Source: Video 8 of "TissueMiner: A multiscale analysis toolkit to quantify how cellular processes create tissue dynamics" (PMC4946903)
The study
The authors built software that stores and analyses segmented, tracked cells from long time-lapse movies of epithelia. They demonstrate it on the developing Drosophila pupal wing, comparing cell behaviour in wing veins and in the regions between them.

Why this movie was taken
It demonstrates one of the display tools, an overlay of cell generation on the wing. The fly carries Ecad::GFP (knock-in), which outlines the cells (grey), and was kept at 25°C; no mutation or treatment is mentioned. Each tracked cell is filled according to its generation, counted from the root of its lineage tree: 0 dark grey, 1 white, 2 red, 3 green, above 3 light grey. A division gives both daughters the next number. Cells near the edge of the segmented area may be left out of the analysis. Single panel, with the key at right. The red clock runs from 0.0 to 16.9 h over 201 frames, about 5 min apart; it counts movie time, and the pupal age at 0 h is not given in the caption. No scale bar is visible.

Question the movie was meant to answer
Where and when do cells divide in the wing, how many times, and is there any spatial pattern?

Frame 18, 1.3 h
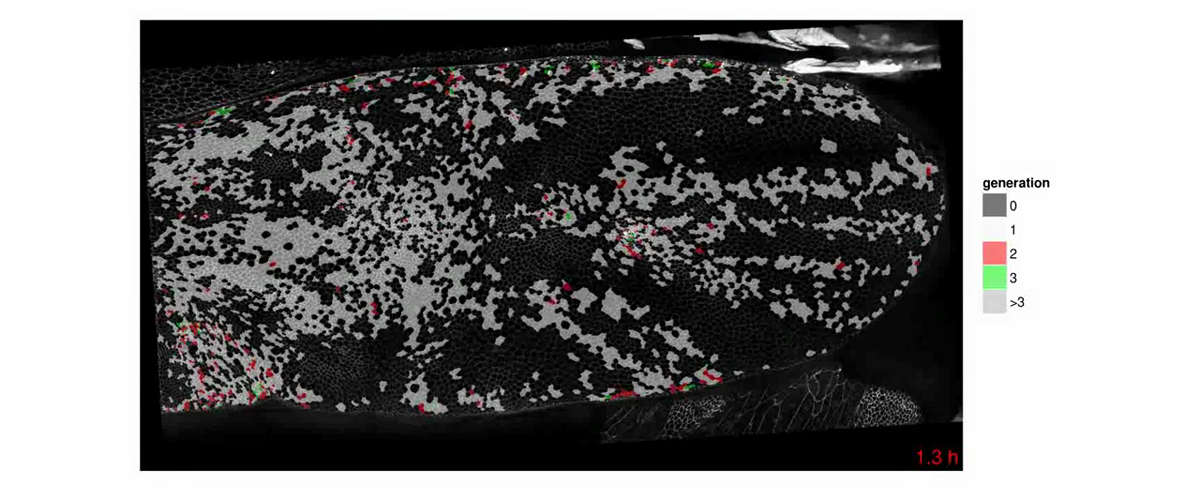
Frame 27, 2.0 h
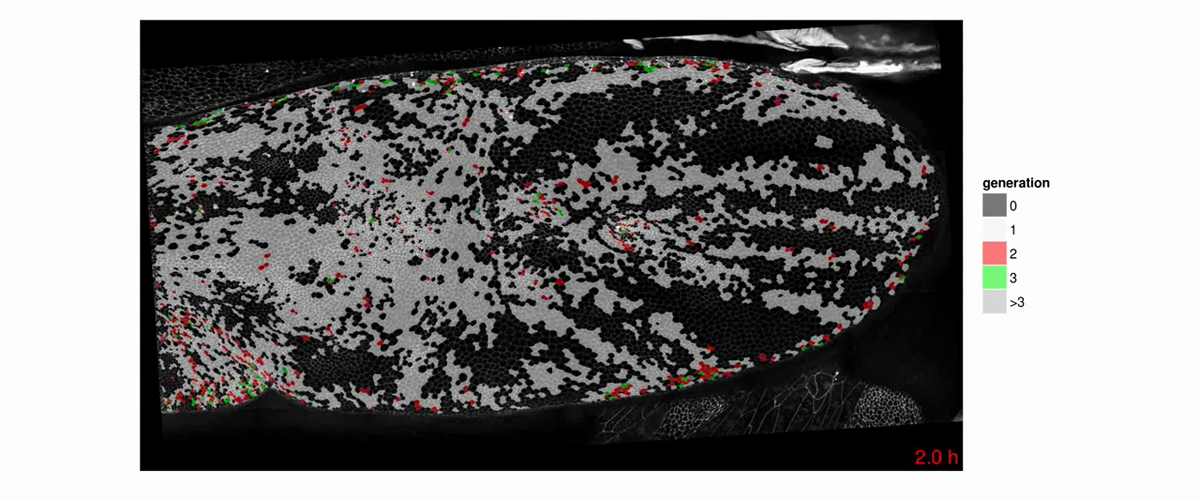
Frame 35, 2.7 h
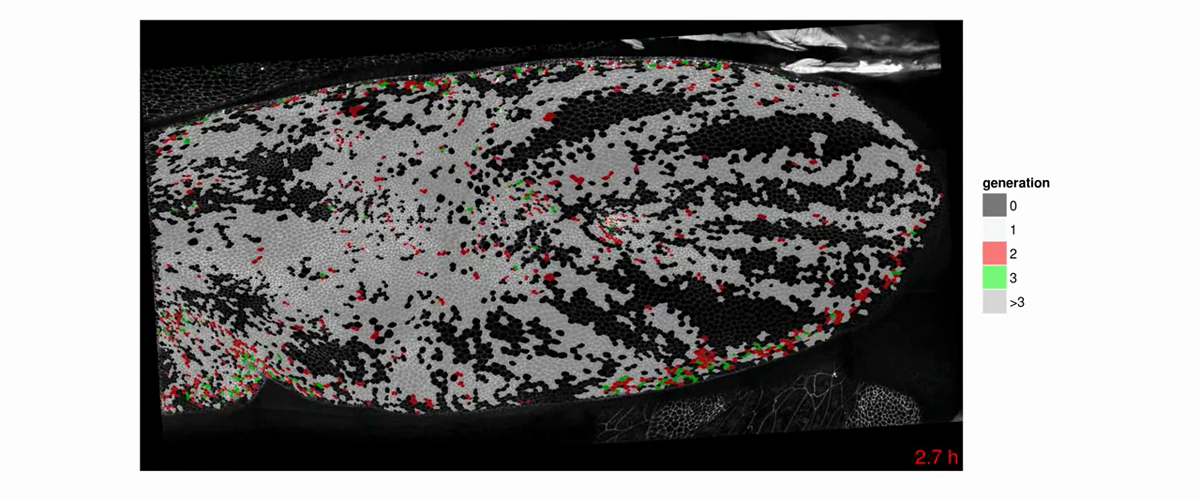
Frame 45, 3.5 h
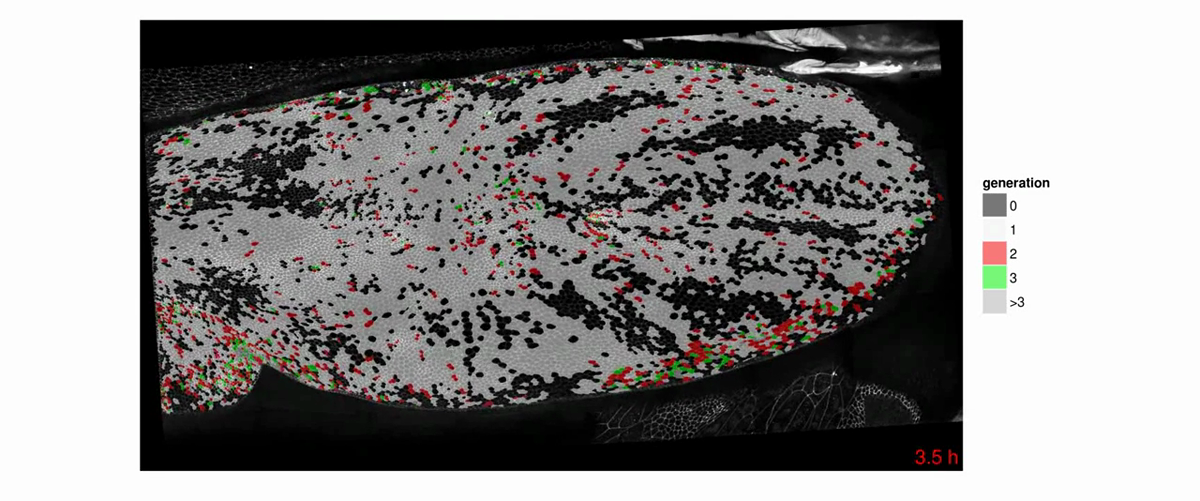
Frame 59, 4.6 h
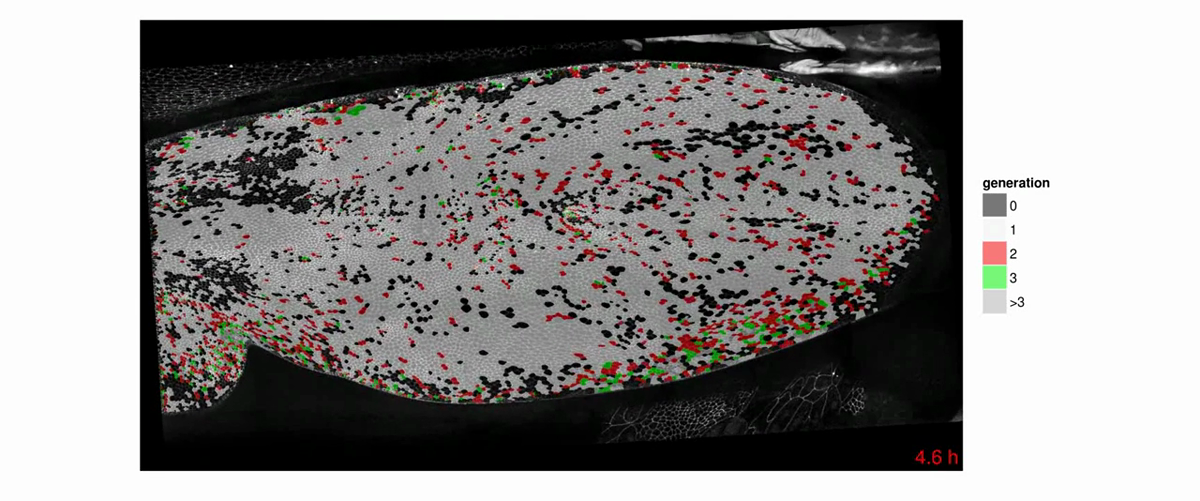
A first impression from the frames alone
The regions that divide first tend not to divide again, whereas a late-starting posterior region does so most strongly. Seen: the proximal central sheet is largely generation 1 by 2 h but gains few generation 2 cells. The posterior mid-blade still holds broad generation 0 territories at 2.0-2.7 h, yet much of it becomes the densest generation 2 block by 9.6-10.7 h. This is opposite to what a fixed cell-cycle length before a common exit deadline would give, since early cells would have most time for a second round. Inference: a regional state, not elapsed time, may license re-entry, and delay in G2 before the first mitosis might even go with that competence. The distal bands beside the midline may not follow the same order.

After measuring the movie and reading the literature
Early-dividing wing blade cells re-divide more often
In one fly pupal wing, blade cells that divided early were about three times as likely to divide again as those that divided late, the opposite of the proposed rule, while the early-dividing hinge is a separate region where a second division is rarely recorded.

The decisive tests, the lineage database and a second wing, could not be run. What follows is one wing, read from overlay colours along tissue points.

The reader saw two real things. The proximal sheet divides early and gains few second-generation cells. The region behind vein L5 still holds large undivided patches at 2-2.7 h, yet becomes the densest second-generation block. Does this mean that early dividers tend not to divide again?

The tissue flows a long way, so I followed it by optical flow on the outlines of Video 10. Checked against the paper's own tracked stripes, 91% of blade and 94% of hinge stripe points stayed in a stripe to frame 134.

The proximal sheet is mostly hinge. There, second divisions are rare whatever the timing: 12 of 367 early points and 7 of 210 late ones. Setting it against the blade compares territories, not early and late cells.

In the blade the order is the reverse of the proposed rule. With no filtering, 175 of 367 points that had divided by 1.3 h divided again, against 119 of 835 still undivided at 2.7 h; early exceeded late in 27 of 31 local tiles. On monotone paths the fall runs from 134 of 220 to 32 of 296. Behind L5 itself it is 17 of 21 against 19 of 48. The relation fades over about two cells. By eye, the band already divided at frame 12 is the one that turns red at frames 75-84. Three regions had too few early points or only a weak effect.

The cause is inferred. Early cells wait about 5 h, matching the published 5.25 h, so a cycle of that length running against cell-cycle exit is the natural reading. A sharp common deadline is not supported: second divisions finish later for later first divisions, and late delays look too short, probably through miscounts. Region is the stronger predictor once the hinge is included, and the cut-off is later behind L5. So the reader is right that region matters, but wrong about the direction of timing within the blade. G2 length was not testable.

The source paper already reports which regions divide twice and plots regional schedules in three wings, where the region behind L5 does not start late as a whole. I saw no first-against-second-division test in the figures opened. The closest older study is unread. The result is largely expected.

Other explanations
1. First reader: early dividers refrain, late starters re-enter, G2 delay giving competence. FOR: hinge versus postL5 averages. AGAINST: reversed in postL5 (17 of 21 against 19 of 48) and in 27 of 31 unfiltered blade tiles. Meets its own refutation test. The G2 part was not testable. About 4%.
2. Regional state with timing only a by-product (for example small subregions having both an early first division and a second). FOR: region has the higher AUC; the hinge shows no timing effect; the nearest vein-flanking bands are narrow. AGAINST: relation holds within most 50-px tiles and fades over about two cells. As co-factor shown; as sole cause about 25%.
3. Spurious early division calls inflating the count. FOR: scattered red and green at margins and sensory organs; very short delays for late cells and in distal L4-L5 (median 1.9 h). AGAINST: requiring a delay over 3 h strengthens the gradient, 126 of 220 down to 8 of 296. About 5%.
4. Drift of my tracks. FOR: about a third of paths are not monotone; 12% false stripe entries in the blade. AGAINST: drift should blur the relation; unfiltered counts agree. About 4%.
5. Hinge only: an earlier division before the movie, or poor tracking of small hinge cells by the authors. My own flow is not worse there (94% retained). Cannot tell.

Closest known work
Nearest opened: PMC4946903 (source). Same: the regions dividing twice, the interval, early and late regions. Left as new: only the within-blade, within-region link between first-division time and a second division, and the lack of it in the hinge.
PMC4574473 (Etournay 2015, passages opened): blade-averaged division rates in three wild-type wings; says pattern may reflect vein signals, data not shown. No such test in the passages read.
PMC5155522 (opened in part): prepupal G2 arrest, String re-activation, roughly synchronous final cycle at 12-24 h, exit at 24 h; gives the common-exit framework, no lineages.
PMC6743789 (opened in part): exit at 24 h and chromatin; no spatial order of second divisions in passages read.
PMC2647916 (opened in part): steroid review, background.
Milan 1996 (PMC38119), the likeliest older precedent, is not in the open collection, so unread; Schubiger and Palka 1987 and Garcia-Bellido 1994 also unread.

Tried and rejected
- 'Usually divide again' as a headline: true only for first divisions before 1 h on filtered paths (134 of 220); without the filter it is 175 of 367, so narrowed to 'more often'.
- Sharp common deadline: not supported; last second divisions come later for later first divisions.
- Monotone filter: only about 65% of paths pass; repeated without it, same sign.
- The first sample of late dividers included points off the tissue at frame 1 (a check montage); repeated with interior points only.
- Region averages as the test: confounded by hinge versus blade.
- Video 9 as a check: 57-58% of its '>20' vein pixels are generation >=2, so its colours may not mark first division; not used.
- Distal L4-L5: few early points and implausibly short delays; not relied on.

